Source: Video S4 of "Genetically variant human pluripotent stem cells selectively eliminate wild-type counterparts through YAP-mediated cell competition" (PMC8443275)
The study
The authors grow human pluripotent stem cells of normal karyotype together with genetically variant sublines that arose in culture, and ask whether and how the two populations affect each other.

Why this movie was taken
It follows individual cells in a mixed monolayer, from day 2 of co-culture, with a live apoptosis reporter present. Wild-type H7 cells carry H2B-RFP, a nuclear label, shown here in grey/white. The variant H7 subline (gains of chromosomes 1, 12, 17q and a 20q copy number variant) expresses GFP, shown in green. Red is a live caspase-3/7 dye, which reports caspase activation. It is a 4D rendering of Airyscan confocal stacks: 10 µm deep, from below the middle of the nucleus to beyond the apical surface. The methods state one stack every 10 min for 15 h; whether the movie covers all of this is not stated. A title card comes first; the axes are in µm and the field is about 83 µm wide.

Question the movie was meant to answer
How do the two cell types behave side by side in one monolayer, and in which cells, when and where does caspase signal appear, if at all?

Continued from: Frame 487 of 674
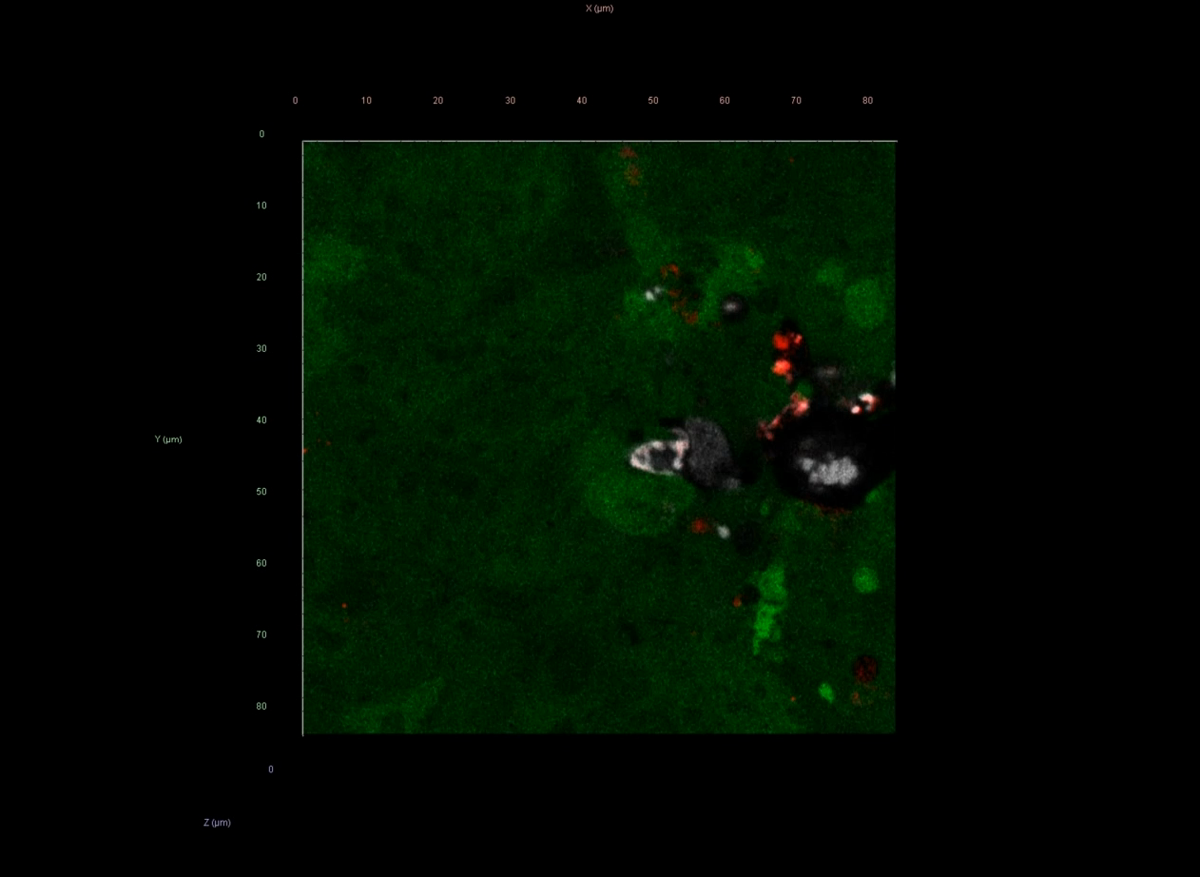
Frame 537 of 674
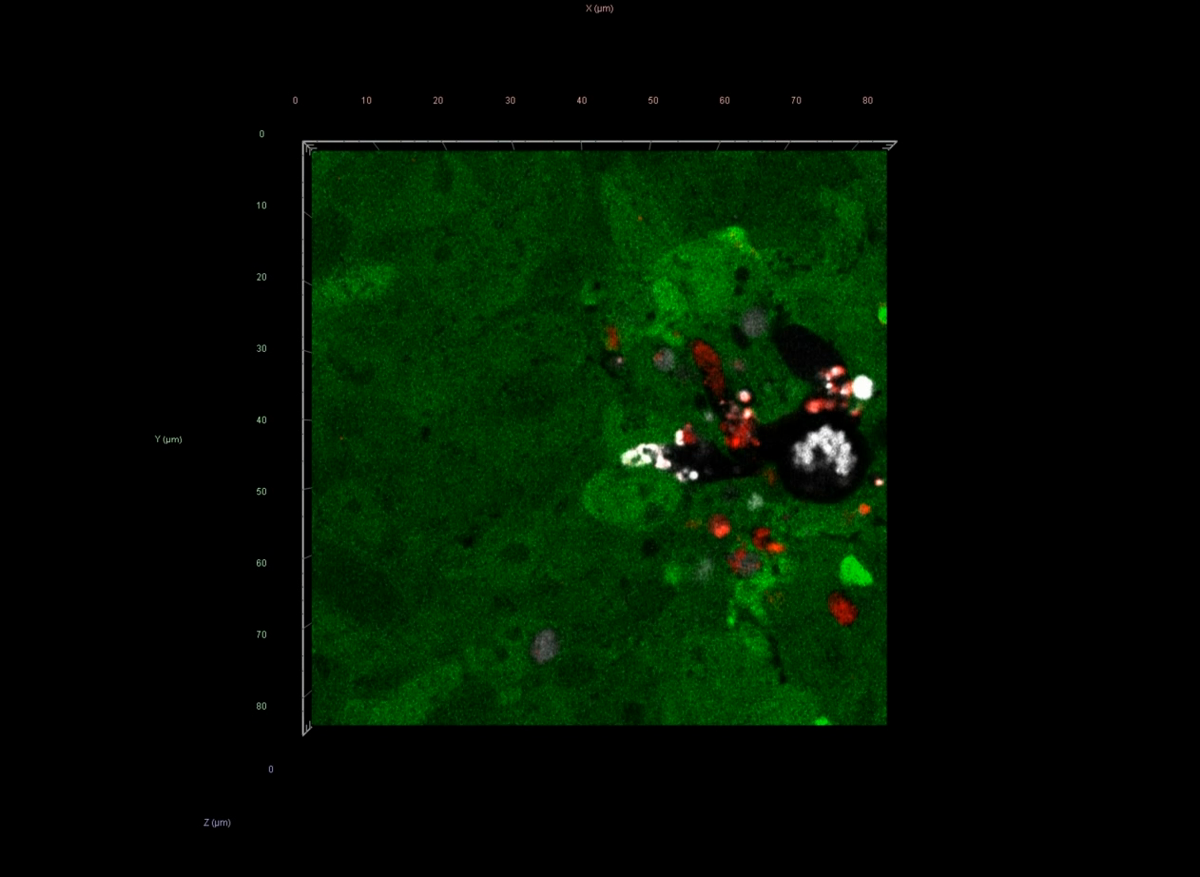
The wild-type cells are probably still at one time point. The cut is moving deeper into the sheet, so nuclei entering or fading from the slice show position, not death. The large cell stays round and variant-free through this depth, and its chromatin resolves into finger-like lumps around a dimmer centre with no clear caspase-3/7 signal. That strongly favours prometaphase over early fragmentation, so a confined cell can still round up and enter mitosis beside dying neighbours. Condensed chromatin has stood at this spot for about 80 min, whereas normal human pluripotent cells complete mitosis in about 29 min (PMC6411485), so this mitosis is probably delayed.

The narrow nucleus remains dense and perforated, with H2B beads beside it, which fits apoptosis. The smooth nucleus next to it gives way to a thin dark neck reaching the mitotic cell, either cytoplasm or space left by a dead cell. Caspase-positive fragments lie along that neck and the mitotic cell's border at several depths, supporting retention over apical shedding.

Small, dim H2B bodies also lie within variant territory, one nearly 50 µm from the mitotic cell. They may be engulfed wild-type remnants being degraded. The oval GFP body shows a nucleolus-like dark spot, supporting a variant nucleus.

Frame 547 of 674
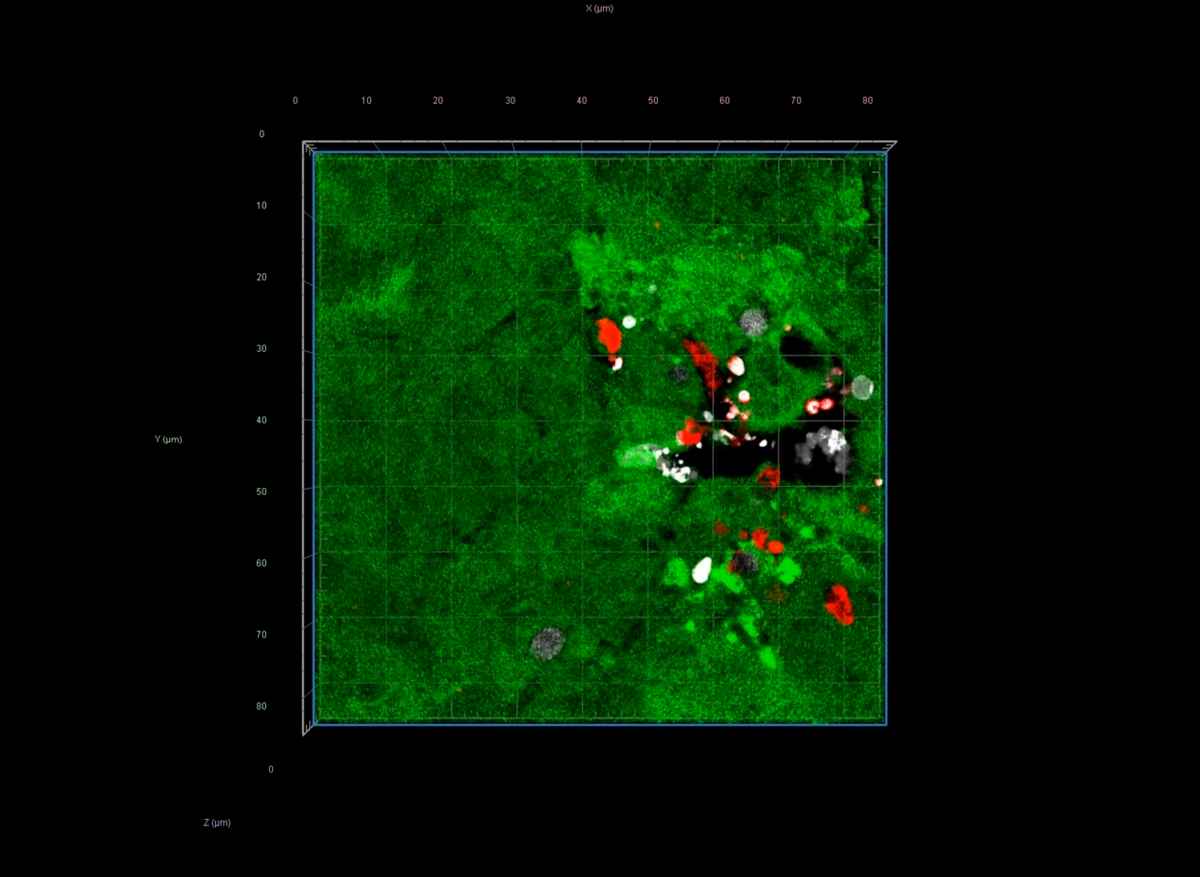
The cells are probably still at one time point: the view has returned from a single section to a rendered volume, and the mitotic cell, dim H2B bodies and large caspase-positive remnants keep their places. The newly visible dense H2B beads therefore probably lie at other depths and need not be new deaths. Several sit inside variant territory, one among compact GFP-bright clumps near caspase-positive bodies. Those clumps could be variant protrusions around wild-type debris or fragments of dying variants, so the H2B-free caspase bodies need not all be wild-type.

The mitotic cell's chromatin is still a lumpy ring without clear caspase-3/7 signal, and it shows no separation. GFP now arches across ground beside it that was dark, so variants overlap its margin at another level; my "variant-free" description holds only for the depths sectioned earlier. GFP also veils the outer part of the narrow nucleus while H2B beads cluster at its gap-facing end, consistent with an apoptotic cell being covered, perhaps engulfed, within the sheet.

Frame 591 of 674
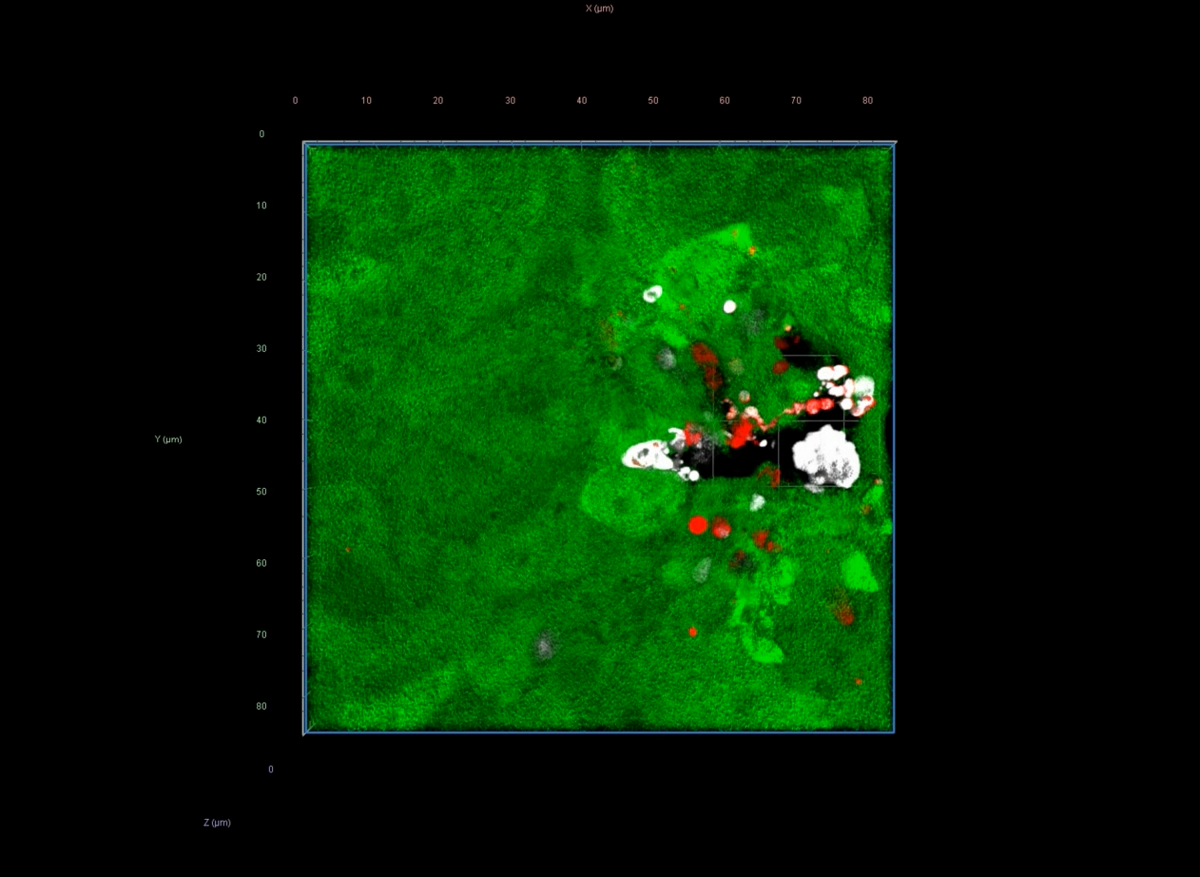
The wild-type and variant cells are probably still at one time point. The cut now retreats toward the viewer and restores the near layers, so H2B and caspase-3/7 bodies that appear or fade differ in depth, not in fate. The mitotic cell's chromatin ring closes into a scalloped mass about 9 µm across, so the ring was a deeper cut through a lumpy ball or bowl of condensed chromosomes, consistent with prometaphase. It still lacks clear caspase-3/7 signal, although dense H2B lumps bearing signal, almost certainly an apoptotic nucleus, crowd one side.

The narrow nucleus regains its bright, perforated face, so variants do not cover it on the near side; the GFP veil I noted lies deeper. Conversely, the large caspase-positive bodies with little H2B dim beneath variant GFP. They therefore lie on the far side, and if that is apical, as I inferred, some could be leaving the sheet, which weakens my general case for retention. Two round caspase-positive bodies nearer the viewer still fit it.

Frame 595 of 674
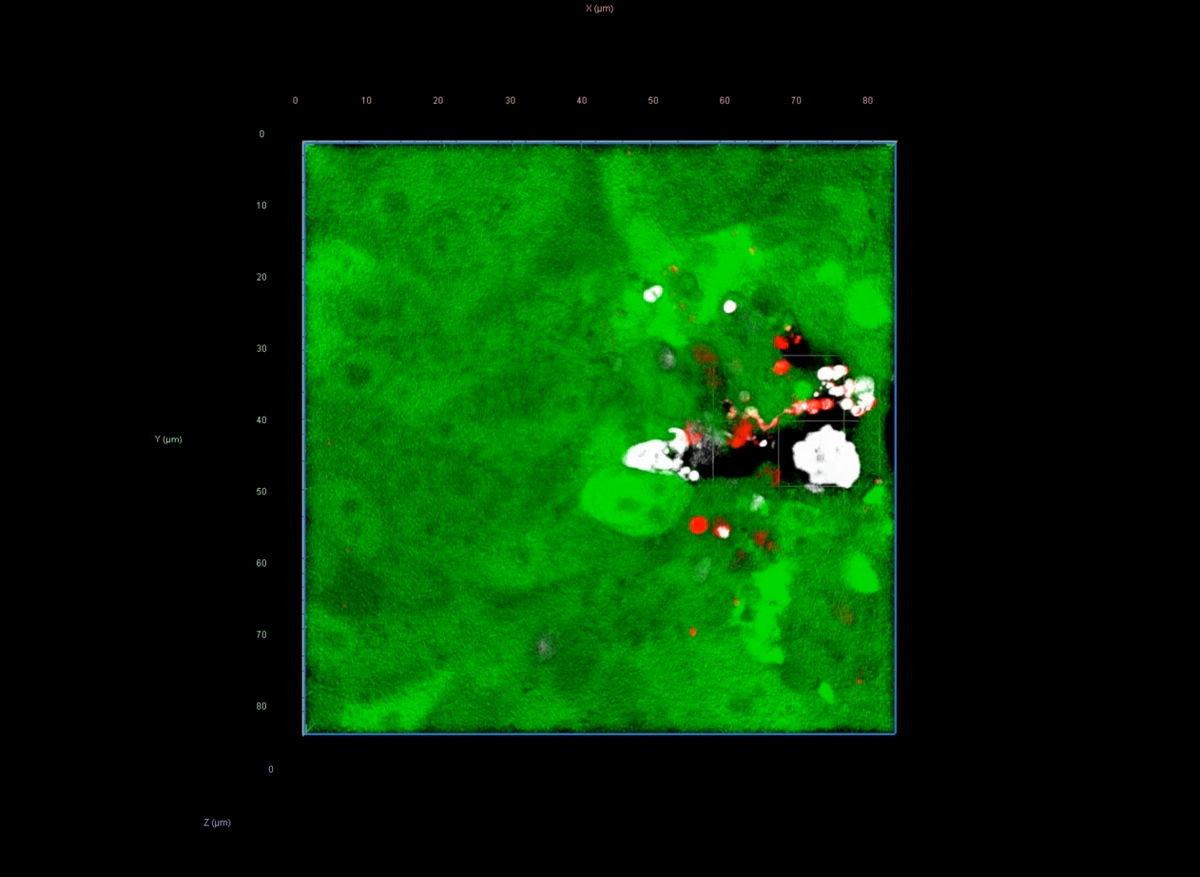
The wild-type and variant cells are probably still at one time point; the cut restores the last near layers, so brighter GFP and newly vivid bodies reflect depth, not rising expression or caspase activation. These layers clarify two neighbours at the border. The oval GFP body, about 14 µm long, now shows several nucleolus-like dark spots, making an intact interphase variant nucleus the best reading. The narrow wild-type nucleus flattened along it has its holes largely covered by H2B, so I should not have called its near face perforated: they are mostly internal cavities. Chromatin pushed to the rim still fits apoptosis, as do the beads at its end, but nucleoli in a squeezed, living nucleus could also exclude H2B.

In variant territory, a dense H2B bead emerges within one caspase-positive body, supporting a wild-type origin for that remnant. Its round neighbour still lacks H2B. Two caspase-positive bodies at the island's edge also lie on this near, probably basal, side, favouring retention there. The mitotic chromatin remains a compact, scalloped mass without clear caspase-3/7 signal.

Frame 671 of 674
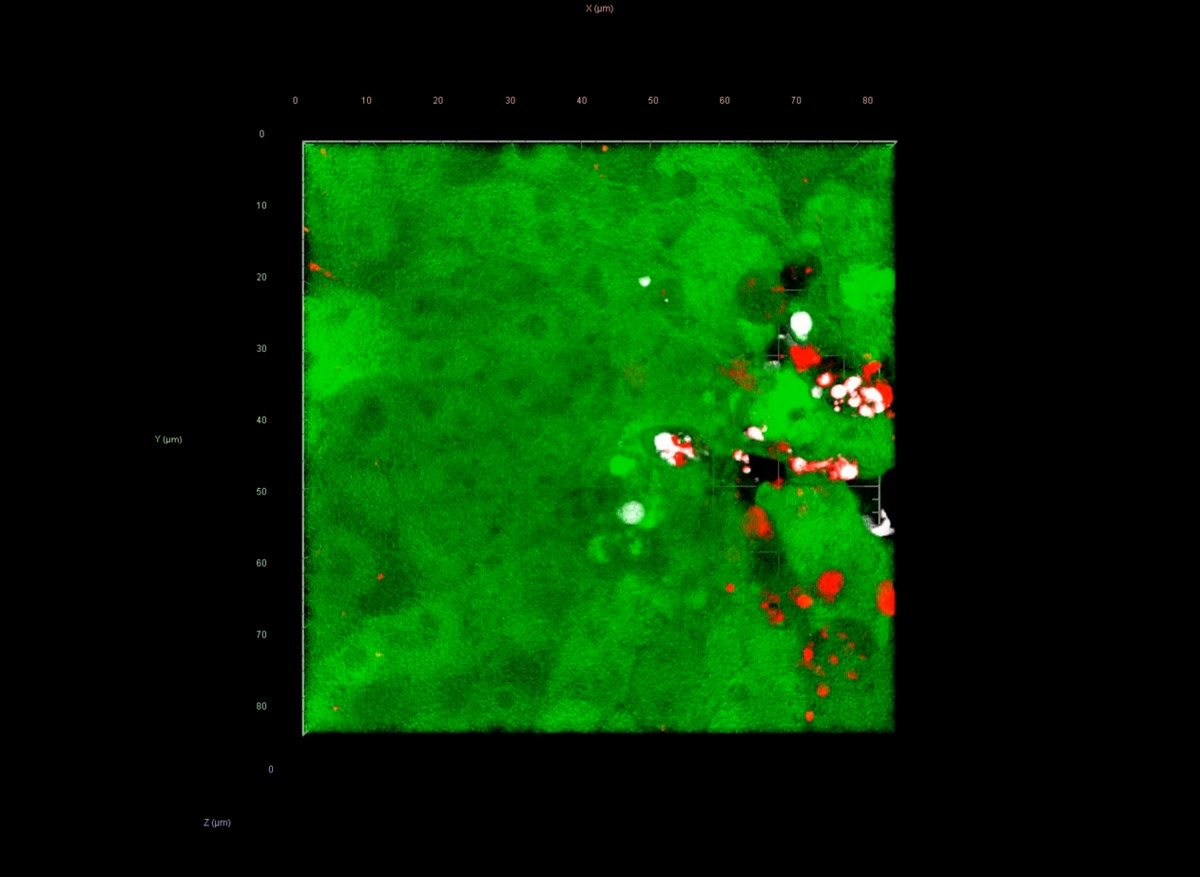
Wild-type cells are lost at the border and variants take most of their remaining ground as time resumes for 19 image steps, about 3.2 h. The GFP-free area falls from about 4.4% to 2.5% of the field, and caspase-positive area roughly doubles. The narrow nucleus, already dense and faintly caspase-tinged, breaks into jagged H2B clumps within about 40 min, and its smooth neighbour gives way to beads. Clumps facing the gap, next to signal already present, become obviously positive over the next hour or so and end as one mixed remnant in a GFP-rimmed pocket. The clumps nearest the variants shrink to one bead that fades without clear signal. Caspase activation therefore differs between pieces rather than simply following break-up, although saturated H2B may hide weak signal.

The mitotic mass stays compact for about another 10 min, then becomes irregular with a caspase-positive cloud against it, and next is a smooth, elongated lump about half its former area. No matched pair of daughter masses appears; one large and two small pieces reach the field edge. After at least 1.5 h of condensation, mitotic death or failed division looks likelier than a normal division, though the cloud could be a neighbour's debris.

The oval variant rounds up and becomes several round bodies, then rings, without clear caspase signal: fragmentation or division. A caspase-negative H2B body about 3.5 µm wide appears beside it and is mostly seen within bright GFP for about 2.7 h, the best candidate for engulfment. Caspase-positive bodies also increase within variant territory, origin unclear. Wild-type elimination is supported; compression as its cause is unproven.

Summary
Human pluripotent stem cells form a cohesive epithelium, so neighbours can influence each other's shape and survival. No clock is shown and much footage is rotation or sectioning, but the image changes in 88 steps (15 in frames 75–127, 54 in 229–403, 19 in 607–671). At the stated 10-min spacing that is about 14.7 h, so nearly all of the 15 h is probably shown.

By frame 75 the wild-type cells were already a small island enclosed by variants; one in mitosis separated its chromatin within a step, beside a caspase-positive corpse. Variants gained no net ground in the first 2.3 h, but by frame 125 two border nuclei had broken into dense, caspase-negative beads. In a fixed slice (229–403) the tissue mostly slid sideways, dense wild-type chromatin persisted for hours with a trace of signal, and then a border nucleus probably collapsed and variants moved 8–12 µm into its place (383–391). By frame 461 only a thin chain of wild-type cells remained: the GFP-free area had fallen from about 14% of the field (125) to 5% (475). Frames 461–605 show one time point, with a rounded, probably prometaphase cell beside apoptotic debris. Between 607 and 671 the narrow border nucleus fragmented, the mitotic cell probably failed to divide normally, and variants filled most of the vacated ground.

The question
Partly answered. Wild-type cells stay confined between variants, continue to enter mitosis, and are progressively lost as variants take their ground (frames 125, 461, 671). Caspase signal is present from the first stack. Where its owner can be identified, it marks condensed or fragmented wild-type H2B, mainly at the island's border and in debris between cells (461, 487, 671). It does not mark all of it: some broken nuclei and beads stay negative (125, 651). Many caspase-positive bodies in variant territory lack H2B, so variant death is not excluded. Elimination is well supported; corralling began before filming, and the clearest advance followed a nucleus's apparent collapse, so compression as the cause is not shown. The movie has no wild-type-only control. In the paper's companion confrontation movies, between 36 and 76 h, the border moves about 5% of the field width into wild-type territory when variants face wild-type, against about 1.4% when wild-type faces wild-type, which supports an effect of the variants but reports neither death nor force.

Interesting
1. Chromatin collapse and caspase-3/7 signal do not track each other simply: some broken nuclei stay negative (125), a condensed body carries only a trace for hours (263–367), and pieces beside one another differ (639–671). Dye kinetics or display saturation could explain this, or some collapse could be caspase-independent. The mismatch is moderately certain, its cause uncertain. Test: image a FRET caspase sensor and mitochondrial potential every minute or two, with and without a caspase inhibitor.

2. Variants may engulf wild-type corpses: an H2B body about 3.5 µm wide is mostly seen within bright GFP for about 2.7 h (615–671), H2B beads lie in GFP-free pockets (487), and a mixed remnant ends in a GFP-rimmed pocket (671). Moderate to low certainty, since overlap in depth looks similar. Test: label variant membranes and lysosomes, give wild-type cells a pH-sensitive tag, and block Rac-dependent uptake.

3. A confined wild-type cell rounded to about 13 µm but kept condensed chromatin for at least 1.5 h (377–609), against about 29 min for a whole mitosis in normal human pluripotent cells, which die readily when held in prometaphase (PMC6411485). It then met a caspase-positive cloud and gave no matched daughters (611–633), while an earlier cell separated its chromatin within 10 min (75–77). Crowding may thus endanger cells in mitosis. The delay is fairly certain, the link to crowding speculative. Test: compare mitotic duration and daughter survival among wild-type and variant neighbours at matched density.

